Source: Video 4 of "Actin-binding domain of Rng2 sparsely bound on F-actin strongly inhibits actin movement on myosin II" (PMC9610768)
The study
The authors use purified proteins to test whether and how Rng2CHD, the calponin-homology actin-binding domain of the fission yeast IQGAP protein Rng2, affects the interaction between actin filaments and myosin motors. There are no cells in this movie.

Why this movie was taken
It is an in vitro motility assay. Rabbit skeletal muscle actin filaments labelled with rhodamine phalloidin (white on black) lie on a nitrocellulose-coated glass surface carrying heavy meromyosin (HMM, a motor fragment) of rabbit skeletal muscle myosin II. Only actin is visible; HMM and Rng2CHD are unlabelled. Both panels contain 200 nM Rng2CHD. Left: 1 mM ATP. Right: 0.2 mM ATP plus 1 mM ADP, used to lengthen the time myosin carrying ADP stays bound to actin (the visible label shows only the ATP). The panels are separate fields. Fluorescence microscopy; the methods give 4 frames per second for this type of assay. Playback is 7.5× real time; no clock is printed. Scale bars 10 µm.

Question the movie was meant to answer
With Rng2CHD present, how do actin filaments behave on muscle HMM under the two nucleotide conditions, and do they differ?

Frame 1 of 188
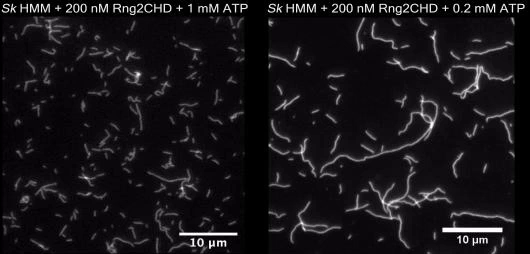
Rhodamine-phalloidin-stabilised actin filaments lie on a lawn of unseen muscle HMM heads, the motor parts of myosin II fixed to the surface. Normally each head binds actin, releases phosphate and then ADP as it pushes the filament, and lets go when fresh ATP binds, so many heads together make filaments glide at several µm per second. Here Rng2CHD, also unseen, can bind along the same actin. The experiment asks whether that disturbs the motor cycle, and whether it matters how long heads stay on actin carrying ADP. With 0.2 mM ATP plus 1 mM ADP, ADP should compete for the empty nucleotide site and prolong the attached state.

At this moment both populations are on the surface, but a single frame cannot show whether they glide. With 1 mM ATP the actin is mostly short pieces of about 1–3 µm, scattered in all directions. With ADP added, many filaments are far longer, bent or kinked, and some cross or join in brighter strands, perhaps bundled by Rng2CHD or simply overlapping. The short pieces could reflect motors tearing filaments before recording, or just a different field or preparation. Kinks suggest filaments pinned at several points, which motion will test.

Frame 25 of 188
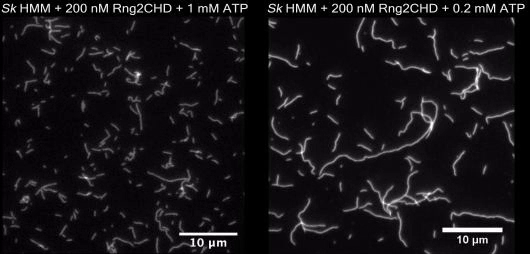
HMM has been arrested at 1 mM ATP but not with ADP added. Over about 6 s, freely gliding filaments on muscle HMM at 1 mM ATP would normally travel tens of µm. Here nearly every short filament stays in place and keeps its orientation, and a brief loss of focus partway through leaves the pattern unchanged. HMM heads probably hold the actin without net sliding, because in another movie of this study actin does not settle on glass lacking HMM. Rng2CHD may alter actin so that heads cannot turn ATP hydrolysis into productive pulling, though inactive heads could also anchor it.

With ADP added, most filaments are already gliding, very slowly: isolated ones shift by about 0.3 µm along their own axis, or 0.05–0.06 µm/s. The long filaments keep their loops and kinks, but this need not mean pinning. A filament held by many heads follows its own track like a snake, so only its ends betray the motion, and here their ends do advance and draw in. Low ATP and competing ADP would themselves slow detachment and therefore sliding. No breakage is evident, so the length difference predates this interval.

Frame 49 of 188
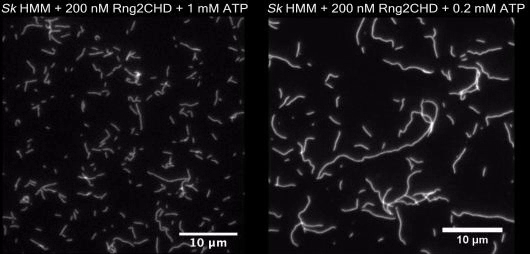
With ADP added, HMM keeps nearly all the actin gliding, very slowly. Near the large open area, a short piece advances by roughly half a micrometre to meet the end of its bent neighbour, and below the long looped filament another piece slides up to close a small triangle. The typical rate is about 0.06 µm/s, and because the displacement builds along each filament's axis, it points to working HMM heads rather than thermal jiggling. The long strand moves too: its free tail, the stub crossing the loop's apex, draws in by about 0.3 µm while the body keeps its course. At the end of the wavy filament, the small fork is closing as two overlapping filament ends are drawn in opposite directions, as expected if their polarities differ.

With 1 mM ATP, the short filaments show no clear net sliding. The higher ATP should speed head release and gliding, so slow nucleotide exchange alone cannot explain this arrest. Rng2CHD may hinder productive force while heads that linger on actin with ADP partly escape the block, but that is a guess; differing motor density remains possible.

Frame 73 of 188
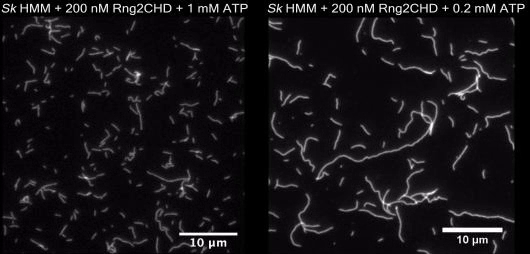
With ADP added, HMM heads pull overlapping filaments off one another, and in one place seem to snap one. The wavy filament bordering the open area and the short piece beyond its end now stand apart, but they were two filaments from the start: their overlap had been visible as a fork and a brighter, doubled stretch, and it shrank steadily as they slid in opposite directions. The loop opens near its apex for the same reason. The tail of its right arm had lain across the tip of the upright filament and has now slid clear, so neither gap is a cut.

The loop's left-hand branch behaves differently. Its leading end had a sharp bend, which brightens as actin doubles up there; a new end then emerges beside the old tip and heads off in another direction. This looks like a true break at the bend, probably because heads behind drove the filament forward faster than its tip could move, although light damage to rhodamine-labelled actin could have weakened it.

With 1 mM ATP, the short filaments still show no clear net sliding or breakage. Longer actin-bound ADP states may therefore restore some force despite Rng2CHD, but not fast gliding.

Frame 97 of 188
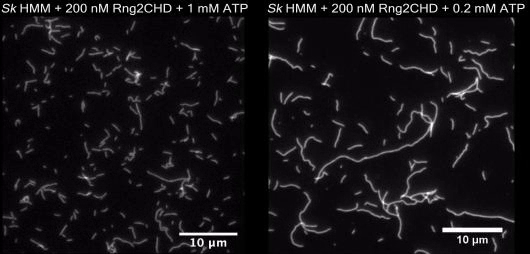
With ADP added, HMM heads keep the actin gliding at about 0.06 µm/s, long filaments and short ones alike. Over these 6 s, the right arm of the opened loop draws back by several tenths of a micrometre, and the tail of the long strand feeding the loop draws in by about 0.4 µm, so that strand is sliding along its own track too. The gap at the apex widens because the two filaments that crossed there move apart. Along the wavy filament, a short partner that had lain over its far end begins to splay off as a fork, and the small triangle below the loop changes shape as its pieces shift relative to one another. Crossing filaments are therefore not locked together, and probably their polarities differ, so heads pull them in different directions.

Midway along the long strand, a kink tightens into a brighter spot, as though actin is doubling up there. The new end of the loop's left branch meanwhile advances away from its abandoned tip, supporting a real break.

With 1 mM ATP, the short filaments still show no clear net movement. The persistent contrast fits partial rescue by longer-lived ADP-bound attachment, but the ATP level also differs and neither panel lacks Rng2CHD.

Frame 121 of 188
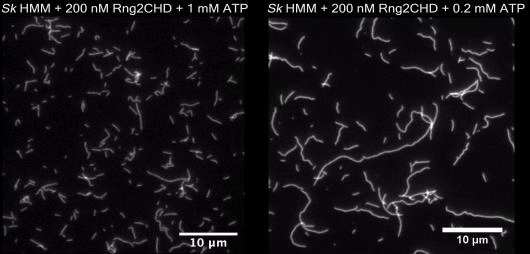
With ADP added, HMM heads drive two filaments into a head-on meeting. The S-shaped filament near the lower left border advances its upper end, while a shorter filament glides toward it from the side; their leading ends meet and begin to slide past each other. Each moves along its own track at roughly 0.07 µm/s, and their trailing ends follow. Neither filament stops at the contact, so heads on the surface probably pull each according to its own polarity.

The loop's right arm slips a few tenths of a micrometre further through its crossing, its lower tip extending as its upper tip retreats. The adjoining long strand also slides along its own path, so Rng2CHD does not rigidly lock these crossing filaments together. At the bright spot midway along that strand, a free end now protrudes. The strand appears to have snapped there, with the two new ends overlapping; the spot began as a single-filament kink and doubled only later, which is the reverse of a pre-existing overlap sliding apart.

With 1 mM ATP, the short filaments still show no clear net sliding, so length alone does not explain the arrest: short pieces move with ADP, yet stay still here.

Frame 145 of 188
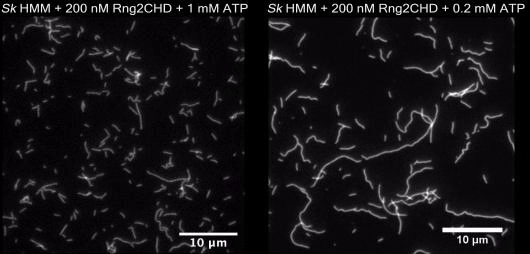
With ADP added, HMM heads now open the break in the long strand. The leading half keeps gliding away along the old path, while the new end of the half feeding the loop veers off it. That rear half is still being driven forward, as its tail keeps drawing in through the loop, so its new front probably bends because it advances more slowly than the rest.

The filament on the lower right side of the long looped strand shows the same mismatch. Its lower end draws in by about 0.4 µm, its upper end gains only about 0.2 µm, and its body becomes more zigzag. A phalloidin-stabilised filament should not shorten by depolymerising, so this looks like mild compression: heads drive the rear forward while slower heads or surface contacts resist in front.

The loop's right arm keeps sliding through the crossing, its lower tip advancing by about 0.5 µm in 6 s. The S-shaped filament and the one it met keep sliding over each other, and their overlap lengthens.

With 1 mM ATP, most short filaments have not moved, but about one in six of those followed has crept 0.2–0.5 µm along its own axis since the start, at most about 0.015 µm/s. The arrest is therefore nearly, but not entirely, complete.

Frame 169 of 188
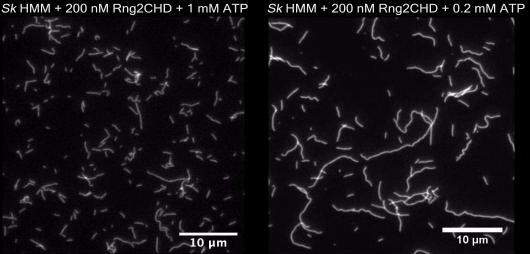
With ADP added, HMM heads keep pushing filaments whose fronts lag, and buckling now appears in more than one. The short, formerly almost straight filament left of the open area draws in its left end by about 0.4 µm while its right end gains only about half that, and it turns wavy. This filament had been gliding smoothly before, so its front has only now met resistance, probably from stalled heads or a surface contact. The isolated filament below the long strand moves both ends forward by about half a micrometre and bends more sharply near its front, so it is steered round a bend more than compressed. In other motility assays, a slowed leading tip with a trailing end that keeps moving precedes breakage (PMC4995457).

The loop's right arm advances about 0.4 µm through its crossing, close to its earlier pace. A branch on the filament near the bright upper cluster slides clear. It is the short partner that had lain over the wavy filament's end, so this is not another break.

With 1 mM ATP, the short filaments remain almost stationary. The contrast fits ADP-prolonged attachment letting heads transmit force despite Rng2CHD, with local obstacles rather than general irregularity causing the buckling.

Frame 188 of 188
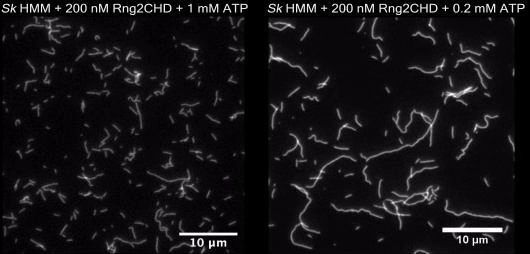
With ADP added, HMM heads go on gliding and buckling actin to the end, without a clear new break. The zigzag filament beside the long strand creeps forward until its upper end lies close to a tiny hooked piece. That piece has been there since the first frame as a separate filament, so it is not a fragment snapped off by bending. The wavy filament just above is driven forward into a neighbouring short filament, and its front now lies along it as a brighter, doubled stretch. The short filament left of the open area crumples further as its rear closes on a nearly stationary front. The loop's right arm advances another 0.3 µm, at the same slow pace of about 0.06 µm/s.

With 1 mM ATP, the short filaments stay nearly put to the end, with a minority having crept by up to about 0.6 µm in 47 s. With Rng2CHD present, HMM therefore holds actin almost motionless at 1 mM ATP, while 0.2 mM ATP plus ADP gives slow but general gliding, local buckling and occasional breaks. Longer ADP-bound attachment probably restores some force, but this movie alone cannot separate that from the lower ATP or differences between surfaces.

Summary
Each HMM head normally binds actin, strokes as it releases phosphate and ADP, then detaches with fresh ATP; many heads together slide filaments at several µm/s. With Rng2CHD and 1 mM ATP, short actin filaments stay attached and almost motionless for about 47 s; about a fifth of those followed creep 0.2–0.65 µm along their axes. With 0.2 mM ATP plus ADP, nearly all filaments glide steadily from the start, at about 0.06 µm/s whatever their length. Long ones follow their own tracks, so mainly their ends reveal the motion. Overlapping filaments slide apart by 12–18 s, which opens the large loop and separates the wavy filament's end; neither is a cut. Two likely real breaks occur at sharp bends: the loop's left branch loses its tip at about 15–18 s, and the long strand parts mid-length, its ends separating at about 31–33 s. From about 30 s, a few filaments buckle as their fronts lag behind their rears.

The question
Yes, the behaviours clearly differ. At 1 mM ATP, actin is nearly arrested, as frames 1, 97 and 188 show. With 0.2 mM ATP plus ADP, it glides slowly but generally, roughly 30 times faster than the typical creep at 1 mM ATP; frames 1, 49, 97 and 188 show this best.

No Rng2CHD-free panel is shown here. In a companion movie at 1 mM ATP without Rng2CHD, most moving filaments glide at about 3.5–4.5 µm/s if it too was taken at 4 frames per second, and its 200 nM panel appears to be this same arrested field. That supports inhibition by Rng2CHD. Another study's Km of 0.3 mM and top speed of 5.5 µm/s (PMC4995457, chicken HMM) would give about 2 µm/s at 0.2 mM ATP, so low ATP alone would not explain 0.06 µm/s. How much ADP itself slows the motion is not shown. Longer ADP-bound attachment may let heads transmit force despite Rng2CHD, but this is an inference: both nucleotides change, filament length differs from the start, and each condition has one field.

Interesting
1. The loop's left branch and the long strand double up at a bend before a new end emerges. Other work explains breakage in this assay by compression between pulling and resisting heads (PMC4995457). I am fairly confident of these breaks, not of their cause, since light could weaken actin. Test by varying illumination and HMM density, and imaging labelled Rng2CHD at break sites.

2. Several filaments turn wavy between 24 and 47 s. Lagging fronts suggest compression, but Rng2 itself may help: a membrane-bound fragment containing this domain bends actin into rings without myosin (PMC8315802). Test by measuring bend spacing across HMM densities and Rng2CHD concentrations, and marking filament polarity.

3. The upper cluster near the open area compacts into a brighter, more parallel strand, while the lower cluster loses some arms and crumples at its far end. Rng2CHD may bundle some actin weakly, but filaments that overlap elsewhere slide freely past each other, so sliding may simply stack them. Compaction is clear, bundling uncertain. Test by two-colour actin imaging with and without Rng2CHD, and bundling assays without HMM.

